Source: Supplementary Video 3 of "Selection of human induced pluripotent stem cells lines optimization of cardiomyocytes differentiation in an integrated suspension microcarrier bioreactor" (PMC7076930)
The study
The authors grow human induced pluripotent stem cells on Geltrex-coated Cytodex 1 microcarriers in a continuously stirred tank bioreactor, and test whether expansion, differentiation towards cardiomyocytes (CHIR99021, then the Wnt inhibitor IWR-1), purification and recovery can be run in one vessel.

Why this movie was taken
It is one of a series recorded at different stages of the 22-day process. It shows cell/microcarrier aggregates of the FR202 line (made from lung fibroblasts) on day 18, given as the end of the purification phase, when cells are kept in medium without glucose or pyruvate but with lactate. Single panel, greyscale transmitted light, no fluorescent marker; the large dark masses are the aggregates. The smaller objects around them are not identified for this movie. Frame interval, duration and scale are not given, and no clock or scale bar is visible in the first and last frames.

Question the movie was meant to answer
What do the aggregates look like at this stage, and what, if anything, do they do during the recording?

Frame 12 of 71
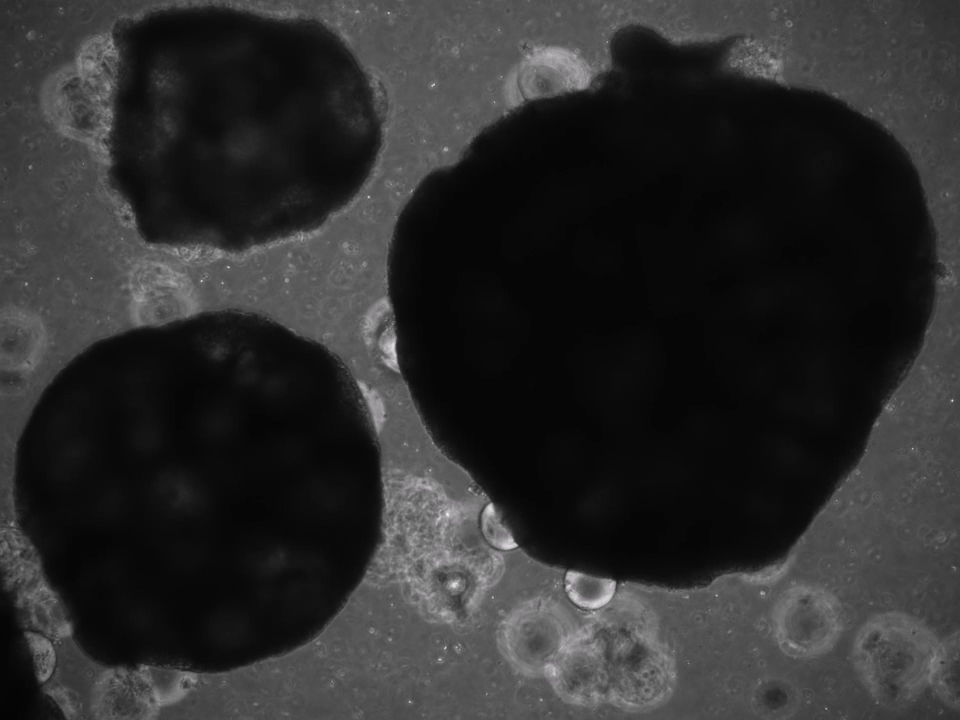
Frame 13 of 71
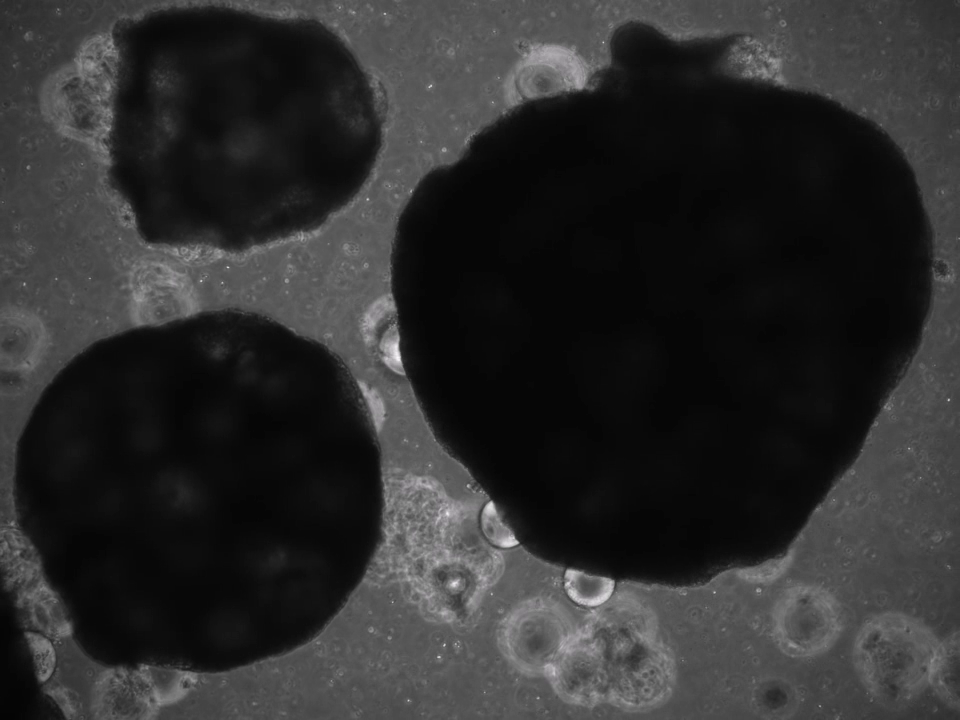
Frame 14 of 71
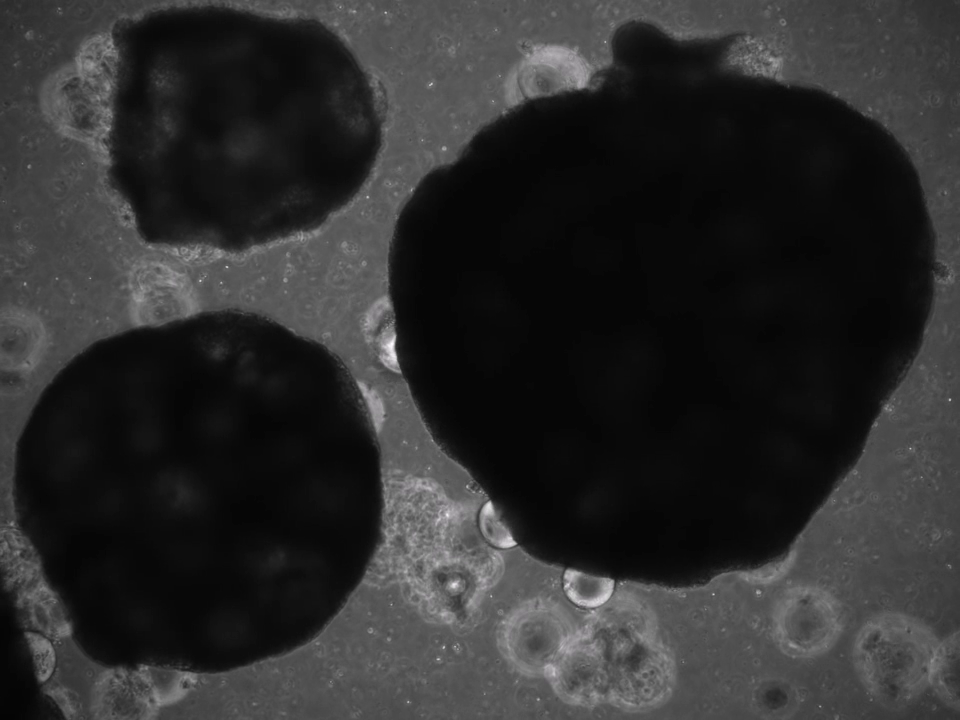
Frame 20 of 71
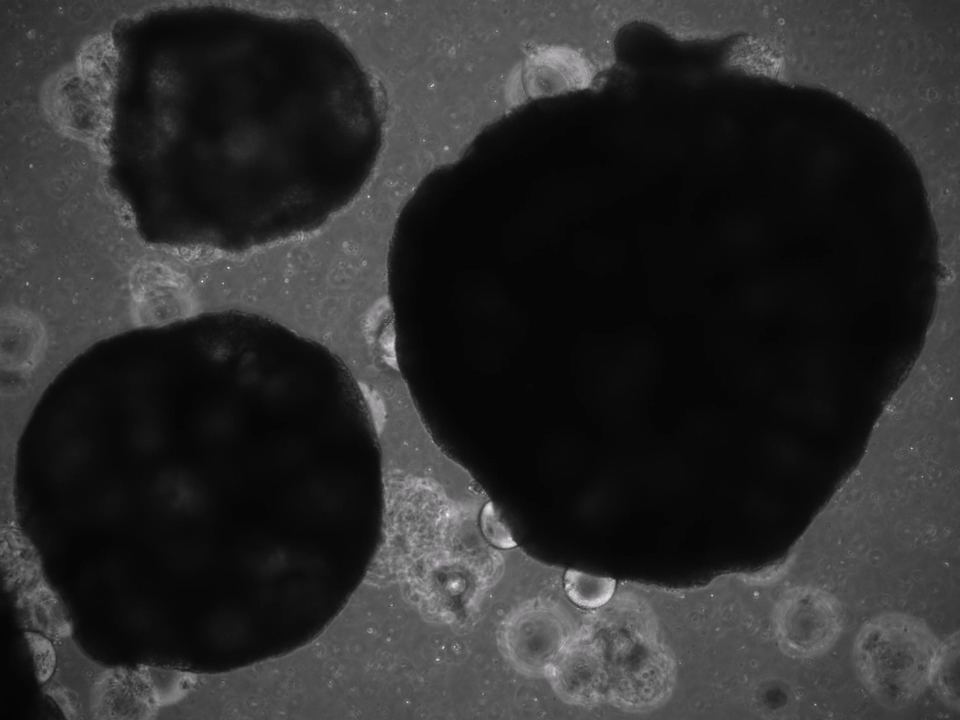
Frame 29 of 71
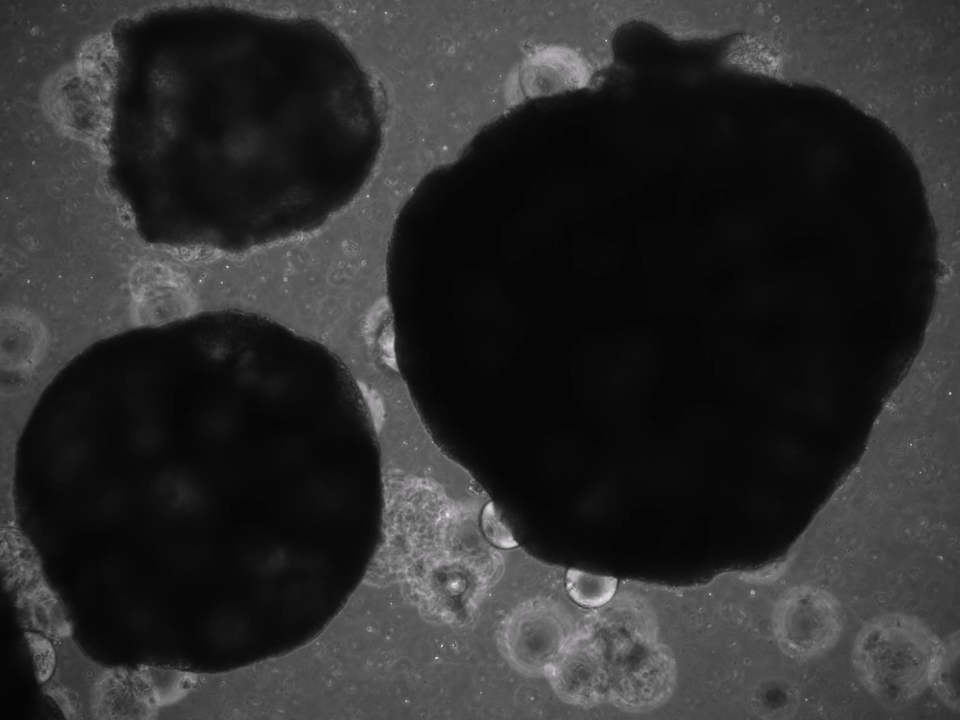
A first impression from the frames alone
The beating aggregate ratchets toward its lobe side, with most of each step tied to a beat. Seen: width recovers after each of the four completed beats, but position does not. The lower margin rests slightly higher after each beat, the body turns a little, and drift between beats is small, while nearby loose objects largely keep their places. In the third relaxation the lower margin kept lifting while the flanks spread, so recoil does not retrace the contraction path. Inference: a symmetric twitch against symmetric contact should give no net travel, so grip on the substrate is probably uneven, or slips differently in the fast shortening and slower lengthening. A cardiac aggregate could then act as a crude crawler, and repeated beating could bring aggregates together or apart at rest.

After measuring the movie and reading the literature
Beating heart-cell clump shifts with each beat
One millimetre-sized clump of lab-grown human heart cells shifts a little in the same direction at each of four beats and almost stops in between, but nobody has tested whether it moves itself or is nudged by moving liquid, its contacts or a tilted dish, and other clumps did not clearly do the same.

Not tested: no file here has contraction blocked, the dish turned or the surface changed, so the cause of the direction is open. The test that could be run, looking at other aggregates, went against a general effect: clean steps appear in 1 of 10 tracked beating aggregates.

What is seen in that one is clear. The largest aggregate makes four complete twitches, each narrowing it by 8-10 px from about 543 px, and its width recovers. Its position does not. Across the four beats the centroid climbs 1.35, 2.62, 1.59 and 0.99 px, while drift over the four following rests totals 0.54 px. About nine tenths of the upward travel is therefore tied to beats, 4 of 4. The body turns 0.67 degrees, again almost wholly in beats. The two neighbouring aggregates stay within 0.1 px and most loose clumps return to place, so camera and stage are excluded. The resting outline superimposes rigidly and light patches inside move with it, favouring sliding with a slight turn.

The path is lopsided. The leftward kick mostly springs back; most of the upward displacement is kept. In the third relaxation the body rose while the flanks spread, as the first reader said, but the lower margin did this in only 1 of 4 beats.

Crawling is not shown. Debris streams past in the rests and before the first beat, about 1 px per frame at the upper right, broadly up and left. A current or a tilted dish could supply the direction while the twitch merely frees a stuck body. The current alone looks weak: it is uneven, hardly moves loose spheres, and a similar median flow on day 22 accompanies no travel. Tilt is untestable here. The steps also shrink over the last three beats, so settling is possible.

On day 22, 2 of 2 aggregates with 6-7 px kicks return to within about 0.3 px, so a strong one-sided kick is not enough. On day 11, 0 of 4 travel. On day 14, 2 of 3 creep 2-3 px without clear rests.

The source paper cites the movies only for beating; Figs 2, S1 and S3 do not bear on motion. The nearest paper opened, PMC8313529, studies beating cardiac spheroids against plates, with no travel in the passages seen. Artificial asymmetric-friction sliders are known. What remains is a beat-tied displacement in one aggregate, a new case of a familiar mechanical principle. Turning the dish, or stopping contraction, would decide.

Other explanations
1. Current plus dithering: not excluded. The first reader missed that suspended debris streams past throughout, also before the first beat: about 0.9-1.1 px/frame up-left at the upper right and 0.5-0.8 px/frame left at the lower right, the same broad sense as the travel and faster than the aggregate (about 0.12 px/frame). Against: flow on the left is weak or up-right; loose rings are hardly moved; a rough drag estimate (inference, assumed density and frame rate) is far below buoyant weight; day 22 has similar median flow (0.22 v 0.23 px/frame) without net travel. 2. Tilted dish plus dithering: not excluded. It needs only that beats reduce friction; neighbours show no appreciable beating, so their stillness is no test. 3. Constant drift that only looks stepped: rejected. 4. Camera or stage shift: rejected. 5. Rolling seen as shift: disfavoured because interior patches follow the outline, but their depth is unknown. 6. Shape or focus change: disfavoured, rest outlines superimpose rigidly, scale 1.000, residual 0.1-0.25 px. 7. Transient settling: steps 2.62, 1.59, 0.99 fall over the last three beats; not excluded.

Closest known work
Nearest opened: PMC8313529 (opened by keyword): self-beating iPSC cardiac spheroids in contact with plates. Same: spherical beating aggregate and mechanical contact. Differs: measures beating under compression; passages returned show no lateral travel. PMC4183116 (opened by keyword): same type of beating cell/microcarrier aggregates, with a video; no travel in the passages. PMC11678828 (abstract only) and PMC8704217 (abstract only): artificial devices moving by asymmetric friction under cyclic actuation; same principle, not tissue. PMC6189840 (abstract only): magnetically oscillated particle chains translating on a surface. Engineered cardiomyocyte-driven walkers are known to me from general knowledge but were not retrieved or opened. Left as new: only the stepwise, beat-tied travel of one unengineered cardiac aggregate, in searches limited to titles and abstracts.

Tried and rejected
Patch tracking with a sign error discarded and redone with a passing test. A phase-correlation call failed. Debris flow in single beat windows is noisy and contaminated by the moving edge, so only rest-window and whole-clip values are used. Rightblob and some ring or knob patch values are unreliable in beat frames. Rolling looked for in the interior: none evident. Day 14 examined for steps: not separable from slow recovery. Lift during relaxation as a general feature: rejected, lower margin 1 of 4 beats.

